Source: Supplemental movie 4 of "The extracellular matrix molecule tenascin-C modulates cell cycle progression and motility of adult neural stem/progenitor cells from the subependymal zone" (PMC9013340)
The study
The authors isolate cells from the subependymal zone of the lateral ventricles of 9-11-week-old wild-type and tenascin-C (Tnc) knockout mice, grow them on poly-D-lysine alone or with added laminin-1 or Tnc, and track single cells and their progeny by time-lapse microscopy.

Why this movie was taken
It is an example of one condition, Tnc knockout cells on a Tnc-coated surface, without added growth factors. Phase contrast, no fluorescent marker, one panel. Cultures were followed for up to six days with an image every 5 min; the interval between movie frames and the exact period shown are not stated. No clock or scale bar is visible in the frames supplied.

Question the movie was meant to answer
How do these cells behave on this substrate over time, in number, shape and attachment?

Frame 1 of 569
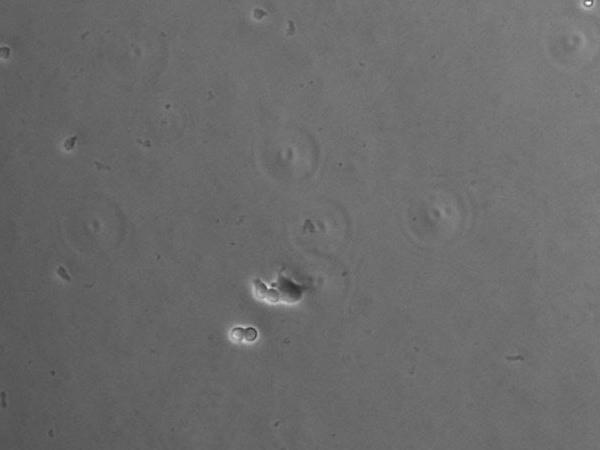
The subependymal zone of the adult mouse lateral ventricle keeps a small population of astrocyte-like stem cells, which give rise to fast-dividing progenitors and then neuroblasts. In the tissue these cells sit in a niche of neighbours, vessels and matrix; tenascin-C, a glycoprotein that can signal through integrins and is only moderately adhesive for many cells, lies there mainly as a layer between the zone and the striatum, and its loss was reported not to disturb adult stem cells or their progeny in vivo [PMC6581678]. Here cells are dissociated and plated sparsely without added growth factors, so survival, division and spreading depend on their own programme, neighbouring cells and the surface. If this is the knockout-on-Tnc condition, it asks how cells that cannot make tenascin-C respond when it is supplied from outside.

At the start two kinds of cell are present. Two spherical cells of similar size touch as a pair, their bright phase halos showing that they stand tall and have barely spread; they could be recent sisters or cells that stuck together at plating, and one frame cannot tell. Nearby, two more small round cells lie against a much larger, darker body. Its low halo, ragged edge with fine spikes and single process on the side away from the small cells suggest a living cell that has already flattened and gripped the surface, though a clump of debris cannot be excluded from one frame. Most other objects are small fragments, leaving few neighbours to provide contact or secreted signals.

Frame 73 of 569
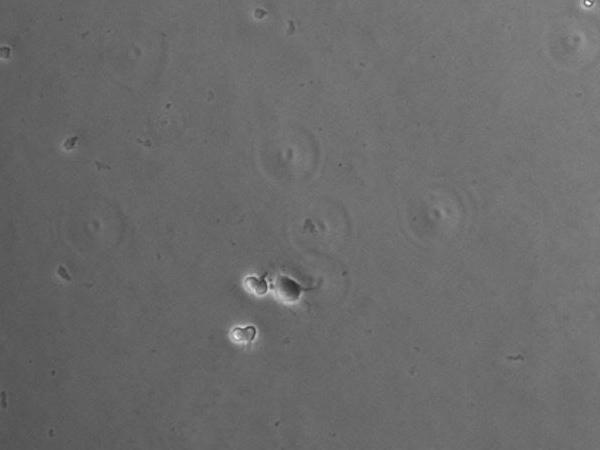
The small cells are alive and motile but weakly anchored: they push out and withdraw short protrusions without spreading. The two beside the large cell shift repeatedly around its edge, separating so that one sits above it and one beside it around frames 25 and 49-53, then coming together again. They now form a tight, lobed pair beside it, with a short process and small material in the gap. Actin-driven protrusion probably powers this, with cell-cell adhesion holding better than the grip on the substrate. That would fit a modestly adhesive tenascin-C surface, but without the other substrates for comparison it is only a suggestion.

The separate pair stays in place while its outlines change from spheres to a heart shape and fine spikes come and go. Neither pair has gained a cell, so no division is evident.

The large cell behaves differently, which settles that it is alive: it keeps one process on the side away from the small cells and extends and withdraws fine spikes around its edge, while its body smooths into a compact oval that stays in place. It is therefore spread, polarised and anchored, so this surface can support attachment for some cells.

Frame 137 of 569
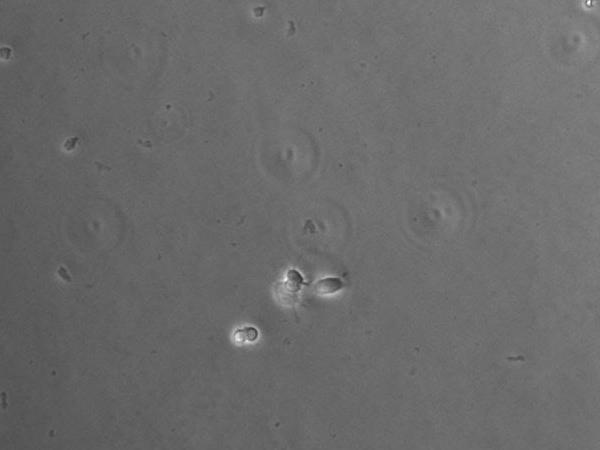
The large cell has divided, giving the first division in this culture. Its long process is gone by about frame 93, its edge is still ragged at frame 102, and by frames 103-104 it is a smooth, bright-edged sphere; at frame 105 two touching spheres replace it, as expected when a mitotic cell rounds up, loosens its grip and completes cytokinesis. Rounding and splitting take only about two or three frames. It is probably a cycling stem or progenitor cell, though phase contrast cannot identify its type.

The daughters re-attach within a few frames. One moves away as a spindle with fine tips, losing contact with its sister by about frame 118, which shows that it can polarise and grip this surface. The other first darkens and flattens beside the small pair. Between frames 133 and 137 its dark oval gives way to a pale, thin, textured area beneath the lobed small cells, with fine spikes still at the same edge. This is most likely that daughter spreading widely, although a failing cell cannot yet be excluded.

The separate pair keeps flexing and sending out brief spikes without moving away or dividing, so the surface alone does not explain the difference between these cells.

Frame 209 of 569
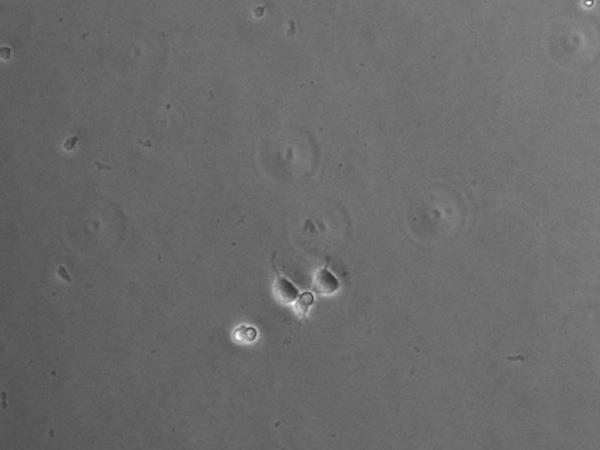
Both daughters of the earlier division survive and take on a similar polarised form, so the thin, textured area was the second daughter spread flat, not a failing cell. It stays flat to about frame 149, then by frame 153 pulls in to a dark, thicker teardrop with a fine process, probably as actomyosin contraction overcomes a wide but weak attachment. Its sister shortens from a spindle to a plump oval. Each holds a process pointing away from the small cells during this interval, and neither leaves, so they seem anchored but not migrating. Their similar size and shape hint at a shared state, though not at a shared fate.

The small pair shuttles back and forth between the daughters. It reaches one by frames 161-165, briefly splits so that its members touch different daughters around frames 173-181, regroups on the first until about frame 193, crosses to the other by frame 201 and settles between them. This supports stronger grip on cells than on the coating. They may be neuroblasts, but microglia also crawl over neighbours.

No further division is evident. The separate pair only extends and withdraws spikes, showing that it remains active without spreading.

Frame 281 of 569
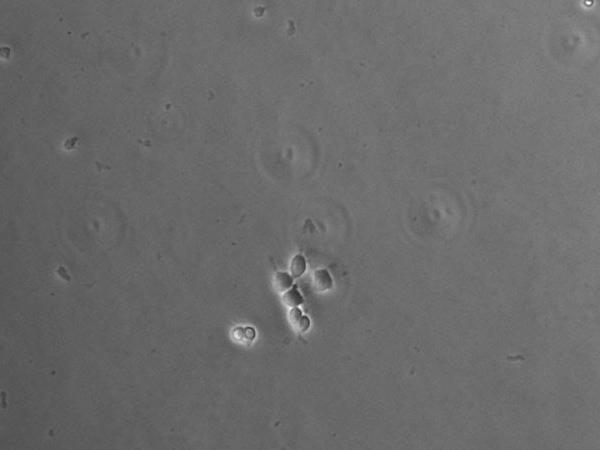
The dividing lineage goes through a second round of division, so it now holds four cells. Both daughters stay dark, broad and process-bearing until just before mitosis. One turns into a bright-edged sphere at frame 248 and is two cells at frame 251; the other is a sphere at frames 252-253, pinches at frame 254 and is two cells at frame 255. Each thus rounds and splits within a few frames, about 146-150 frames after the first division at frame 105. The near-synchrony fits the shared state suggested earlier and probably reflects similar cell cycles inherited from one mother. Repeated division is what fast-amplifying SEZ progenitors do, and here it occurs without added growth factors.

The four first huddle, then loosen: three form a column and one stays slightly apart, probably as they regain grip after mitosis.

The small pair backs away, then splits at frame 248: one member slips between the dividing cells while the other stays below with a branched process. They reunite at about frame 270 and dock onto the column without dividing. The separate pair again only flexes and extends brief spikes, so proliferation is confined to one lineage.

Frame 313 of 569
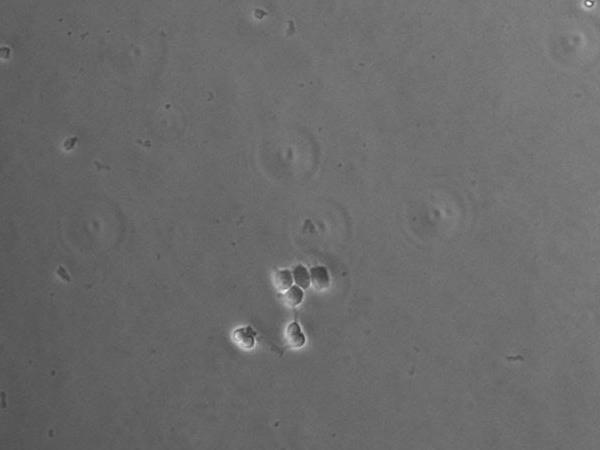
The four cells of the dividing lineage re-form contact after their second division and tighten into one compact group, still four in number. They first loosen: the far cell stretches to a point away from its relatives and by frame 287 has a gap to the cell it had touched. From about frame 289 it instead meets the formerly separate cell, probably its sister by position, and around frames 301-303 both swing back against the others. By frame 307 three lie in a row with the fourth beneath. Their shared borders are now straighter, which suggests cell-cell adhesion, probably cadherin-based, flattening their contacts as cortical tension falls there. Such cohesion without dispersal fits weak grip on the coating, though related cells may simply prefer each other.

The small pair undocks as the group draws in, keeping a thin strand to the nearest cell, either a process or a stretched contact. By frame 313 it also has a thin process with a flattened tip reaching toward the separate pair, which puts out a dark, irregular protrusion of its own. Contact between them is not established, and neither pair has divided.

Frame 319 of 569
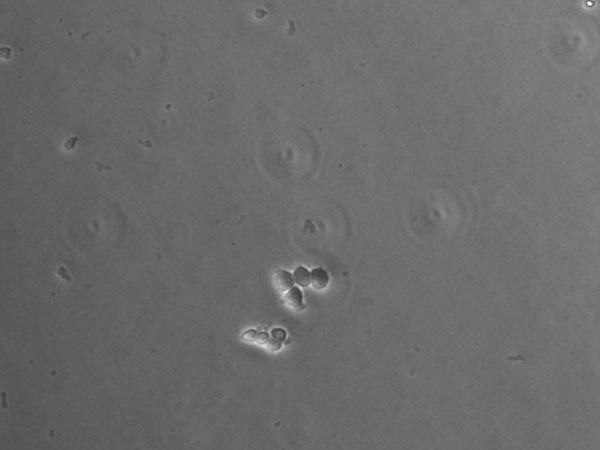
The two non-dividing pairs join into one cluster of four, so the contact that was uncertain in the last note is now real. Members of the small pair act one after the other. By frame 314 one has elongated across the gap along the line of the earlier process and touched the separate pair, while its partner stays tethered to the dividing lineage. That partner hesitates: it moves in, stretches back to the lineage's lowest cell at frame 316, then loses that link, rounds up and docks by frame 319. The new group arises by migration and adhesion, not division.

A leading process followed by the cell body, with cells trailing in a brief chain, resembles neuroblast movement, though microglia remain possible. The process probably gripped the other cells and actomyosin pulled the body forward. Crossing open coating shows that weak spreading does not prevent fast movement here.

The dividing lineage stays at four cells and cohesive, though some of its cells round slightly and its lowest cell tapers to a ragged tip.

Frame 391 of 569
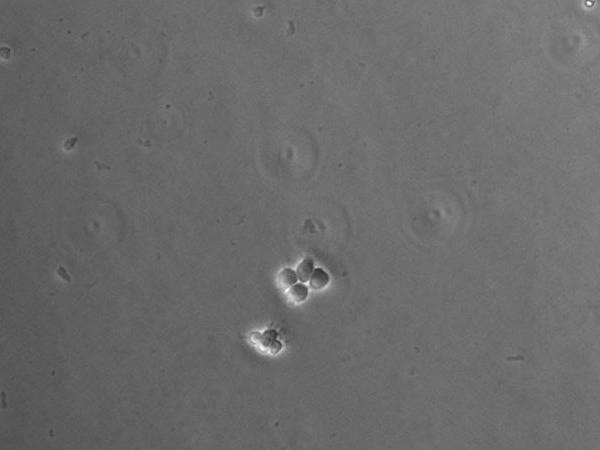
The dividing lineage holds at four cells and repacks them from a row of three plus one into a compact diamond. The outer cell first presses against the middle one, squeezing it narrow by frame 331. The middle cell then lengthens and slides outward between its neighbours, clearly by frames 371-391, as the lowest cell draws in its ragged tip and rounds. Cortical tension and cell-cell adhesion probably drive this, keeping the relatives together while their contacts remodel. They have not divided since frames 251-255, but that wait of about 140 frames is still just short of the 146-150 the previous cycle took, so it does not show cell-cycle exit.

The four small cells also stay together, without an added cell. They shuffle continually and extend fine processes onto the coating, most clearly at frames 331-355, then pull into a tighter clump. They do not return to the nearby lineage, so their earlier attachment to it was reversible. Their rough outline at frame 391 could be ruffling or early blebbing; death is not established.

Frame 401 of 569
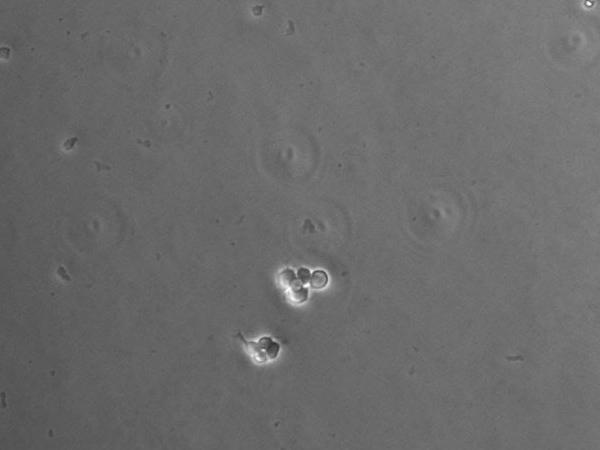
The dividing lineage begins a third round of division, which confirms that the long wait since about frame 250 was a cell cycle, not an exit from it. The cell at the outer point of the diamond shortens and drops back between its sisters by frame 398, becoming round and smaller in outline. By frame 401 two smaller bodies replace it, one in its place and one in the central gap, so the group most likely holds five cells. Rounding probably comes from rising cortical tension and loosened adhesion, followed by rapid cytokinesis. The cell at the end of the row also becomes a smooth, bright-edged sphere, probably in mitosis itself, though it has not yet split. The other two are less rounded, so synchrony is only partial so far.

The small-cell cluster keeps shuffling and gains no clear member. It packs tightly at frame 396, loosens into a short row, then extends a process with a branched tip away from the lineage. This continued motility makes the rough outline at frame 391 more likely ruffling than early death.

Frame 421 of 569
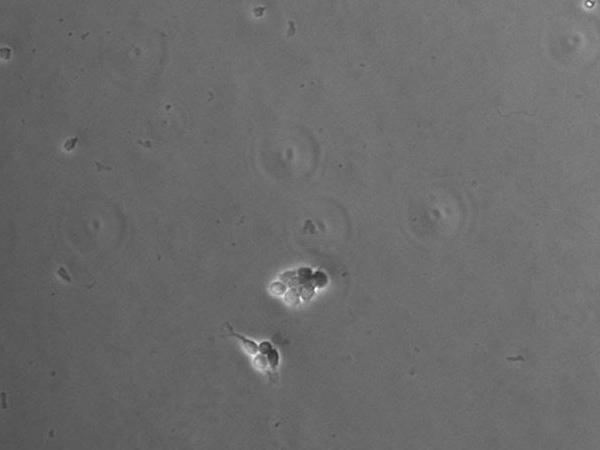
The dividing lineage completes its third round, going from about five cells to at least seven and probably eight. The divisions come one after another. The end cell and the lowest cell are both mitotic spheres at frame 404; the end cell splits at frame 405 and the lowest at frame 406, when its two daughters are small bright spheres. The remaining outer cell rounds up at frames 410-412 and is probably divided from about frame 413, with its daughters separable by frames 418-421. The round takes roughly 12-17 frames after a wait of about 150. By position, the first two to divide (frames 401 and 405) are sisters from one mother and the last two (frame 406 and about 413) from the other, which hints at inherited cell-cycle timing, though neighbours could also influence one another. The daughters stay packed and flatten against one another, so mitotic rounding does not break up the group.

The four small cells do not divide. One becomes a tapered spindle with a longer, branch-tipped leading process, while others probe with brief processes on the opposite side. The cluster barely moves, perhaps because these pulls oppose each other. The growth-cone-like tip favours neuroblasts, but does not exclude microglia.

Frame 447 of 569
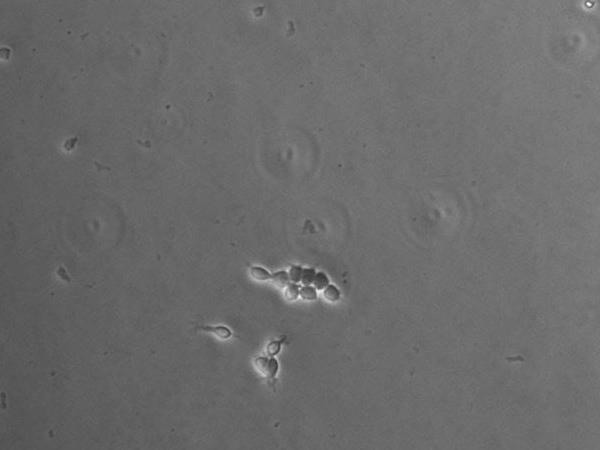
The dividing lineage now holds eight cells, distinct by frame 430, so its third round is complete. After mitosis the sisters loosen from a packed mound into a flatter, beaded group. One end cell elongates until only a thin neck joins it to its neighbour, and the opposite end cell edges outward, but neither leaves. Their traction on the coating is probably rising while cell-cell adhesion still holds them.

The tapered small cell breaks away from its cluster between frames 434 and 438, leaving three behind. It advances in steps: its body jumps forward as it detaches, pauses at frame 443 while the branched tip stays extended, then moves up again by frame 447 with little tip advance, shortening the process. Such saltatory movement, in which actomyosin and microtubules bring the nucleus up behind an anchored process, is typical of neuroblasts and strengthens that reading, though identity needs markers. A second cell then stretches toward the lineage, its branched process leading and its base still attached.

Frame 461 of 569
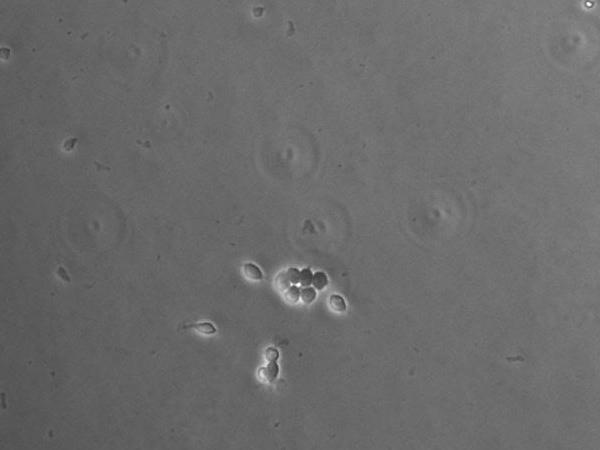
The dividing lineage loosens, though its eight cells do not divide again. Both end cells part from a core of six, but reversibly. The elongated one thins its neck to a strand or gap by frame 452, re-contacts at frames 454 and 459, and is separate again at frame 461. The opposite one opens a gap by frame 454, is met by a stretching sister at frame 459, then parts. The six stay packed in two rows. Traction on the coating now seems nearly balanced with cell-cell adhesion, which weakens the earlier impression of lasting cohesion.

The lone small cell extends its leading process by frame 452, briefly with a trailing one, and its body follows by about one cell length up to frame 456 before pausing. This again fits neuroblast-like stepping. The second small cell does not escape: it drops its reach by frame 449, rounds onto its two companions and later extends a branched tip again, probably because its grip ahead failed while its rear stayed attached.

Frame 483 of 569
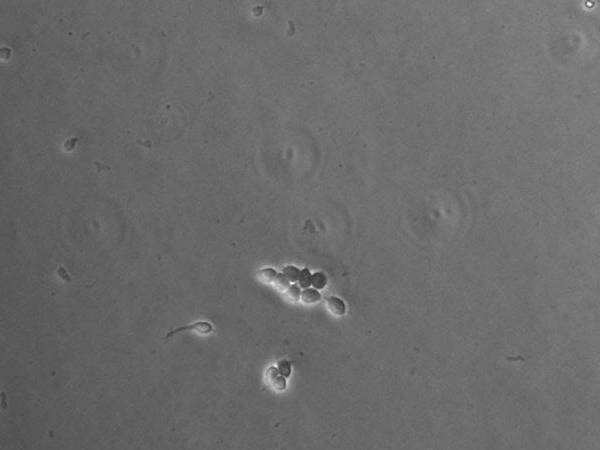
The dividing lineage tightens again: its eight cells do not divide, and the elongated end cell rejoins the core. It touches a sister through a thin bridge at frame 465, loses the link and rounds up at frame 468, then reconnects by frame 472. The bridge shortens until the cell docks by frames 482-483. The core sister stretches toward it too, so both probably contract across a shared adhesion. The opposite end cell also regains contact from time to time, through a tapered tip, but stays outside. The group is scattering and re-forming rather than dispersing.

The lone small cell lengthens its leading process to nearly two body lengths while its body stays put. Its tip forks at frame 465 and bends by frames 475-483, probably exploring before the next somal step, although a prolonged pause or neurite-like outgrowth is possible.

The other three small cells reshuffle but fail to advance: one swings to the far side of the trio by frame 463, and the outer one keeps a branched process toward the lineage until about frame 482, then withdraws it as the trio compacts.

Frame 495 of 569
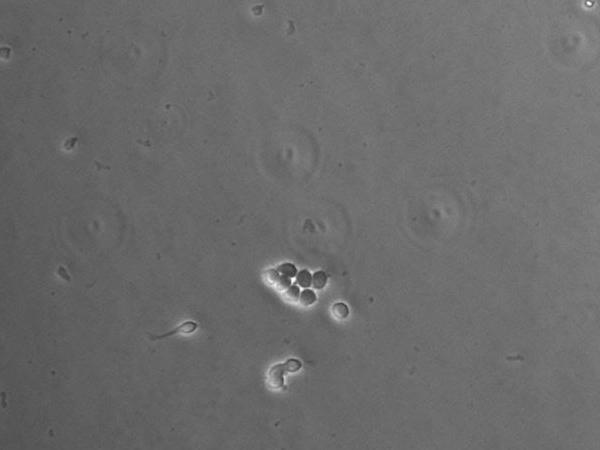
The outer cell of the dividing lineage repeatedly makes and loses contact with its sisters. By frame 487 it stretches a narrow neck to the nearest core cell, loses it and rounds up by frame 489, reaches back by frame 491, then is a detached sphere by frame 495. Probably a small adhesion forms, contraction pulls on it, and it fails before the cell can dock. Its rounding could precede mitosis, but it comes early relative to the previous cycle and follows lost contact, so recoil is likelier. The other seven stay packed, with the rejoined end cell tucked in further; none divides.

The lone small cell resumes migration, its body gaining almost one body length in small steps while its leading tip advances mainly after frame 491. This favours exploration before movement over the prolonged pause considered earlier.

The trio opens into a curved row: one cell shifts outward and probes away with a fine process, still held by a neck to its companions.

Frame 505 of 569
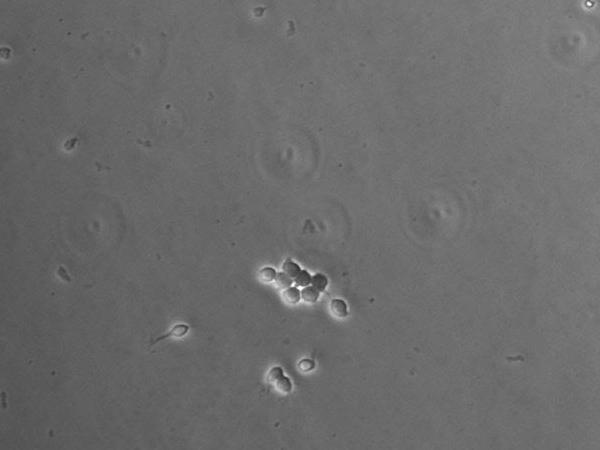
The outer cell of the dividing lineage docks with its sisters, then is pulled or pulls itself away. It stretches back by frame 497 and presses flush against the core by frames 498-500. It then elongates outward, and by frame 505 is held by only a thin strand. This rapid return to a spread shape shows that the earlier rounding was recoil, not mitosis. The core also loosens: the cell at its opposite end bulges outward but stays attached, and gaps open between sisters. The lineage remains at eight cells, still balanced between cohesion and traction.

A second small cell now breaks contact with its cluster. It probes away from its companions, its neck narrows through frames 502-503, and a clear gap opens by frame 505, leaving a compact pair. Its forward grip has probably outlasted its rear adhesion for the moment, although contacts here have often re-formed.

The lone small cell's body advances about half its length while its leading process shortens and bends, consistent with another somal step. A fine trailing process appears only briefly around frames 497-498, so its polarity holds.

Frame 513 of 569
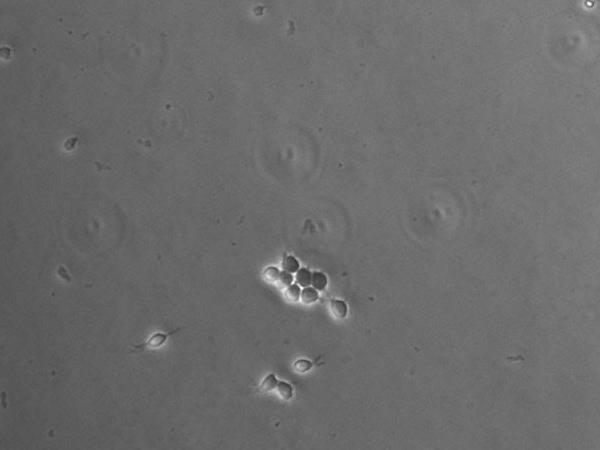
The second small cell's detachment proves reversible. By frame 508 a narrow bridge links it to the pair, and it is drawn close through frames 509-511. By frame 512 it is separate again, with a forked process pointing away. Contraction probably pulls along the renewed contact until that contact fails and forward grip wins. The remaining pair also loosens to a narrow waist, with fine spikes on its outer side.

The lone small cell slips back slightly at frame 506, then advances, for a net gain of well over one body length by frame 513. Its leading process shortens and a trailing process persists from about frame 509, making it bipolar. This could be rear attachment stretched by the advance, or preparation to reverse.

The dividing lineage stays at eight. A core sister stretches to meet the outer cell at frames 507-508, but the link fails by frame 509; at frame 513 both point fine tips across the gap. Another sister shifts outward while the opposite end cell tucks in, again suggesting traction and cohesion are balanced.

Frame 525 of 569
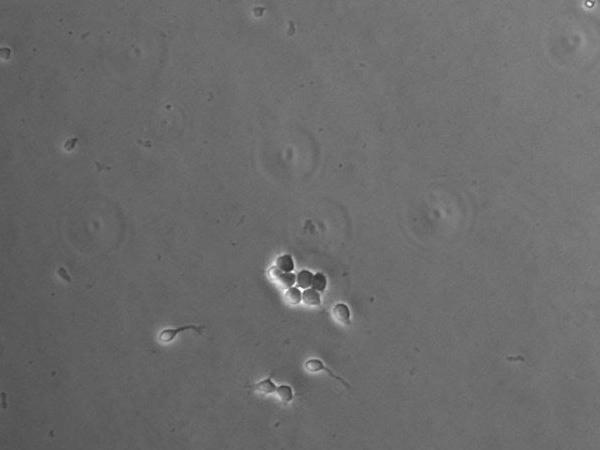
The lone small cell appears to reverse polarity, favouring the preparation to turn back suggested in the last note. By frame 515 the process on its advancing side is gone, while the one facing back toward the other cells grows and branches. Its body waits until about frame 519, then jumps more than half a body length toward that process and pauses as the tip keeps probing. Growth before the somal step suggests that actin and microtubules first established a new front, then motors drew the nucleus behind it.

The second small cell also re-polarises: it withdraws its forked process, rounds and edges farther from the pair, then rapidly extends a long process away from it from about frame 521. Its escape is holding for now. The pair compacts at frame 517, then loosens again without separating.

The dividing lineage stays at eight. The outer cell remains apart from the seven-cell core, which only repacks; no mitosis is evident, but a previous-length cycle has not yet elapsed.

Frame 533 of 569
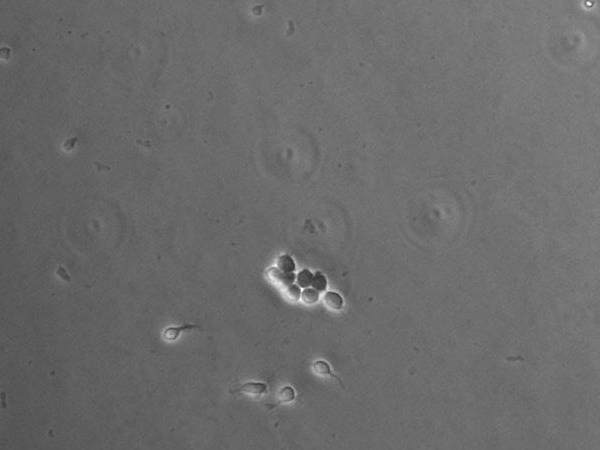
The small cells now all act singly: the last pair pulls apart, leaving a clear gap by frame 533. Its outer member first stretches and holds a forked process away from its partner through frames 528-532. The other briefly extends a process on the opposite side by frame 532, so opposing traction probably broke the contact, although earlier escapes were reversible. After separation the second cell instead shows a short, broad-tipped process on a new side, so its direction is not yet set.

The second small cell's escape still holds. Its process lengthens and bends while its body waits, then the body jumps about half its length forward as the process shortens at frame 533. The lone cell keeps its reversed polarity: its tip branches and simplifies repeatedly, and its body makes a smaller advance. Both again fit neuroblast-like stepping.

The dividing lineage stays at eight. The outer cell re-contacts the core by frame 529, stretches, then becomes a compact oval against it, probably drawn in by contraction across the renewed adhesion.

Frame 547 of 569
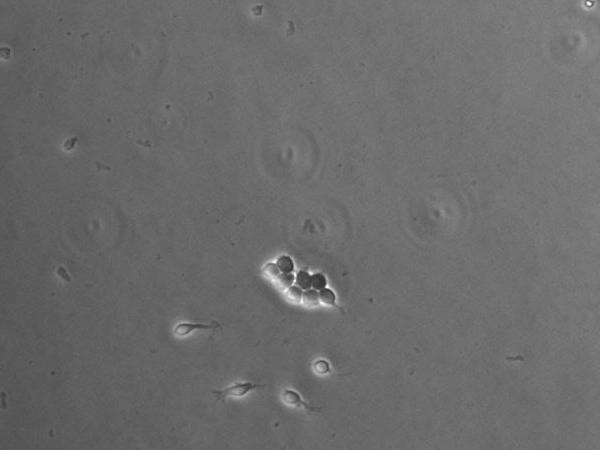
The last small pair's separation proves reversible before it holds again. By frame 535 the outer member extends a process back to its partner, which withdraws its broad-tipped process. They stay linked until about frame 542, while the partner grows a new process on the side facing away. A gap opens by frame 545, leaving the outer member bipolar. A new front probably pulled the partner free by straining a weak contact.

The lone cell keeps its reversed polarity, but its body now creeps about one body length forward while its branched tip advances alongside it. Migration here can therefore be nearly continuous, not only stepped. The second small cell stays put, losing and regrowing a fine process, so its earlier advance has stalled.

The dividing lineage remains at eight. Its outer cell stretches away, then is drawn in against the core while keeping an outward process, again balancing cohesion and traction. About 130-145 frames have passed since the third round, close to the previous interval of roughly 150, but no mitotic rounding is evident.

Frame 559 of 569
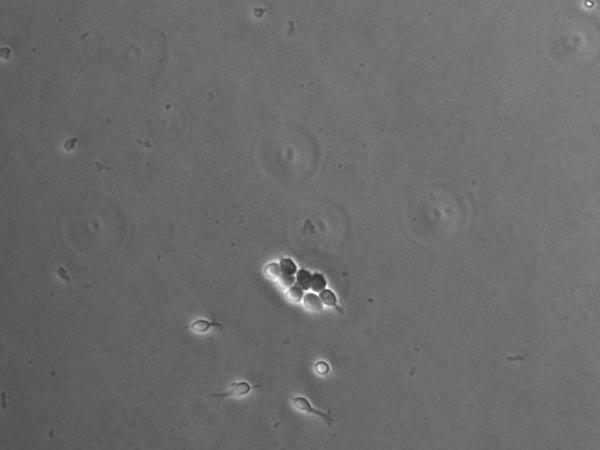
The lone small cell returns to stepped migration, so the near-continuous creep of the last note was a phase rather than a change of mode. Its body waits until about frame 553, then advances about one body length by frame 559. The forked tip hardly moves, so the leading process shortens, consistent with an anchored front and actomyosin and motors drawing the nucleus up behind it.

The last pair's separation still holds. The partner gains over half a body length away from the outer member while its branched process lengthens. The outer member makes little net progress with processes at both ends, probably because their pulls oppose each other. The second small cell loses its fine process and becomes a smooth sphere in place; weakened grip is likelier than mitosis, as no small cell has divided, but it cannot be excluded.

The dividing lineage stays at eight. One middle cell briefly elongates, and the outer cell narrows its contact while keeping its outward process. Roughly 140-155 frames after the third round, a fourth could still be due.

